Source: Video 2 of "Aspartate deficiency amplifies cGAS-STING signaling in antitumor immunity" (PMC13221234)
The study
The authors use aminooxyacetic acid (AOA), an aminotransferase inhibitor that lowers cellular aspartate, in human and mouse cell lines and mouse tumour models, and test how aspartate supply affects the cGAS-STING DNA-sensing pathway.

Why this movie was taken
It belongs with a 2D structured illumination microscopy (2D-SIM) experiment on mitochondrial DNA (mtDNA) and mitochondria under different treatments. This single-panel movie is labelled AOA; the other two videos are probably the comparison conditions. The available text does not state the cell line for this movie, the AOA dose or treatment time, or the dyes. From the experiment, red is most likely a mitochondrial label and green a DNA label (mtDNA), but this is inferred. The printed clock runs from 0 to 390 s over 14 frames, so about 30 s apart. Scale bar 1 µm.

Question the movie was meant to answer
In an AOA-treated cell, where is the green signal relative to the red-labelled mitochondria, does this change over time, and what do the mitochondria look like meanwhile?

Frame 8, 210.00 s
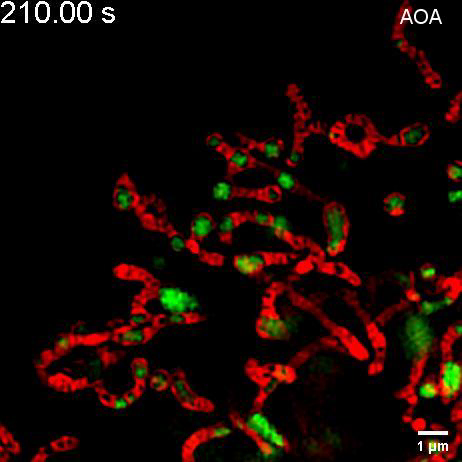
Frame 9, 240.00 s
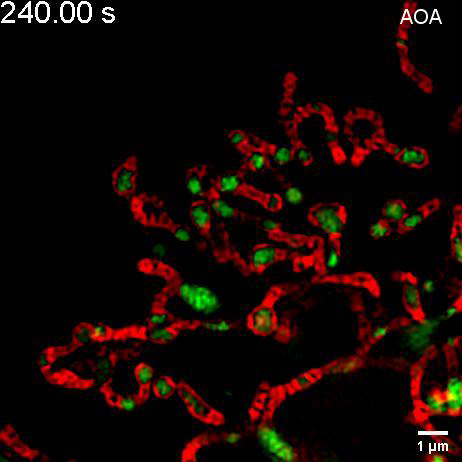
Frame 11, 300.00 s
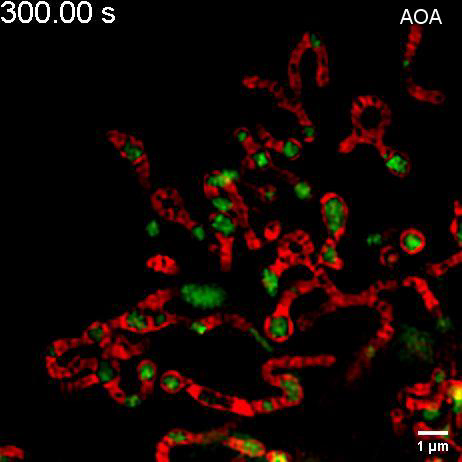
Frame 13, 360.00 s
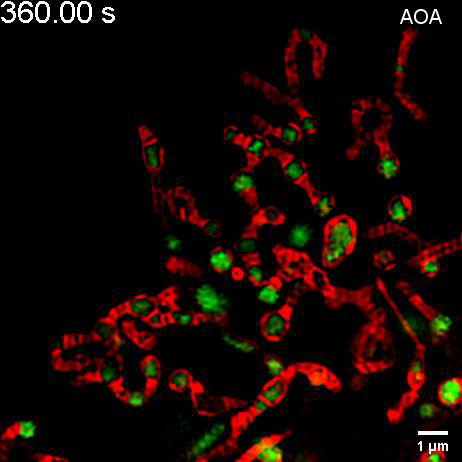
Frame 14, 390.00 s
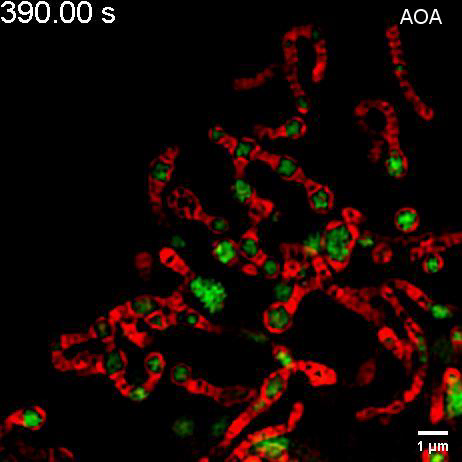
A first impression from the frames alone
DNA signal is drawn out as a thin streak where mitochondrial membrane label becomes almost invisible. Seen: at 240 and 270 s a mitochondrion tapers into a long thin tail with DNA signal near its tip. From 300 to 390 s elongated DNA-positive streaks lie in the same corridor with little or no membrane label, roughly pointing to the lower DNA-bearing mitochondrion. The notes do not mention them. Known: motors can pull thin mitochondrial tubules. Inference: mtDNA may enter and stretch within a very thin tubule or bridge. If so, a missing rim partly reflects membrane too thin to detect, which matters for scoring release. A bare DNA strand or an out-of-focus tubule is also possible.

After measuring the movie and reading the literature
Stretched DNA probably inside a thin mitochondrial tube
In one AOA-treated cell, a streak of DNA signal that looks almost bare carries a faint mitochondrial membrane signal, so it more likely lies in a very thin mitochondrial tube than free in the cell, though this is not proven.

What could not be tested comes first: whether membrane encloses the DNA, whether a motor pulls it, and whether AOA causes it. The claim rests on one event in one AOA cell, followed over 6 frames; neither other movie shows the same thing.

The streak is real. From 240 to 390 s a narrow green object lies between the left mitochondrial cluster and the lower mitochondrion. At 300 s it is about 1.1 µm long with an apparent cross-section near 0.2 µm. At 240 and 270 s it sits at the end of a tubule whose red fades gradually.

At normal display its membrane label looks almost absent. Measured in the streak's core, red is 23-42 grey levels, 0.27-0.45 of green, and remains in pixels far from any bright mitochondrion, where background is near zero. The large green oval beside it, which the authors circle, gives about 0.06-0.13 despite being brighter. A synthetic green-only streak gives at most 0.14. With the gain raised, a red edge runs along the streak at 330 and 360 s.

Other measurements weaken this. Among size-matched green objects away from bright red the median ratio is 0.15, but 10 of 36 in AOA and 14 of 197 in ABT-737+S63845 reach 0.3. Faint red therefore favours a membrane without proving it. Red dips to 3-7 along the path from 300 s, so a complete bridge is not shown. Frames are 30 s apart and the green total varies, so one persistent object is inferred, and defocus may explain 390 s.

The best explanation is a nucleoid drawn out in a very thin tubule, about 68%. PK Orange stains inner membrane, so a narrow tube with few cristae should look dim; that is inference. A Mock branch that grows out and then holds DNA stays clearly red: DNA entering a side branch is not peculiar to AOA, and thinness alone need not hide the label.

The paper does not mention the streak in what was read. Figure 4G circles the oval and stops at 240 s, with the streak unremarked at the inset's edge. Supplemental Figures 7 and 8 add nothing on it. The nearest known work, PMC7478960, shows nucleoids carried in thin KIF5B-driven tubules, less often in thinner ones. What is left is a long, stretched nucleoid with barely visible label, seen once.

Its value is cautionary: DNA without an obvious red rim may still be inside a mitochondrion. The circled oval is at the red floor, so this does not overturn the authors' main example.

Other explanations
1. Tubule partly out of focus or tilted, about 15%. For: f14 is faint and the green integral changes. Against: green is narrow and sharp in f11 and f13 while red is dim.
2. Bare released mtDNA strand, about 12%. For: red gaps, and 14 of 197 ABT objects away from bright red have equal core R/G. Against: streak R/G is 2-3 times the size-matched median and above the circled oval; it starts from a tapering mitochondrion.
3. Bleed-through, chroma subsampling or spill from neighbours making the red, about 4%. For: raised matched background in f12. Against: matched background median 0-4, red persists over 6 px from bright red, brighter green oval has less red.
4. Local loss of membrane potential in a normal-width tube, about 1%. Against: green only about 0.2 µm wide. Not directly tested.

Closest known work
Nearest: PMC7478960 (opened in passages; Qin 2020). Same: live super-resolution shows nucleoids riding in thin dynamic tubules (some 200 nm or less), 88% of 17 events ending at the tip, handed on by fusion, KIF5B-driven. Differs: TOM20/TFAM labels, no AOA, and nucleoids are less often carried in thinner tubules. Left as new: a nucleoid drawn out to about 1.1 µm with nearly invisible inner-membrane label (one event), not found in the passages read.

PMC6143240 (opened in passages): same SYBR Gold SIM approach; no stretched nucleoid found in the passages read.

PMC6513570 (abstract only): nanotunnels in human muscle by EM, free-ended or connecting; DNA not mentioned in the abstract.

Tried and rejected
- Red as pure codec, bleed-through or neighbour spill: not favoured.
- Red-to-green ratio as proof of enclosure: rejected, because 10 of 36 AOA and 14 of 197 ABT size-matched objects reach 0.3 or more.
- The streak splitting to make the bright spot below it at f12: not supported; the spot's green (163 px x mean 119) exceeds the f11 streak's (81 px x 59).
- Complete membrane bridge: not proven, red dips in f11-14.
- AOA-specific streaks: not supported by counts. Thin green objects: 14 in AOA, 9 in Mock, 21 in ABT-737+S63845 at one threshold; many lie in ordinary tubules or at frame edges, and the movies have 14, 15 and 30 frames.

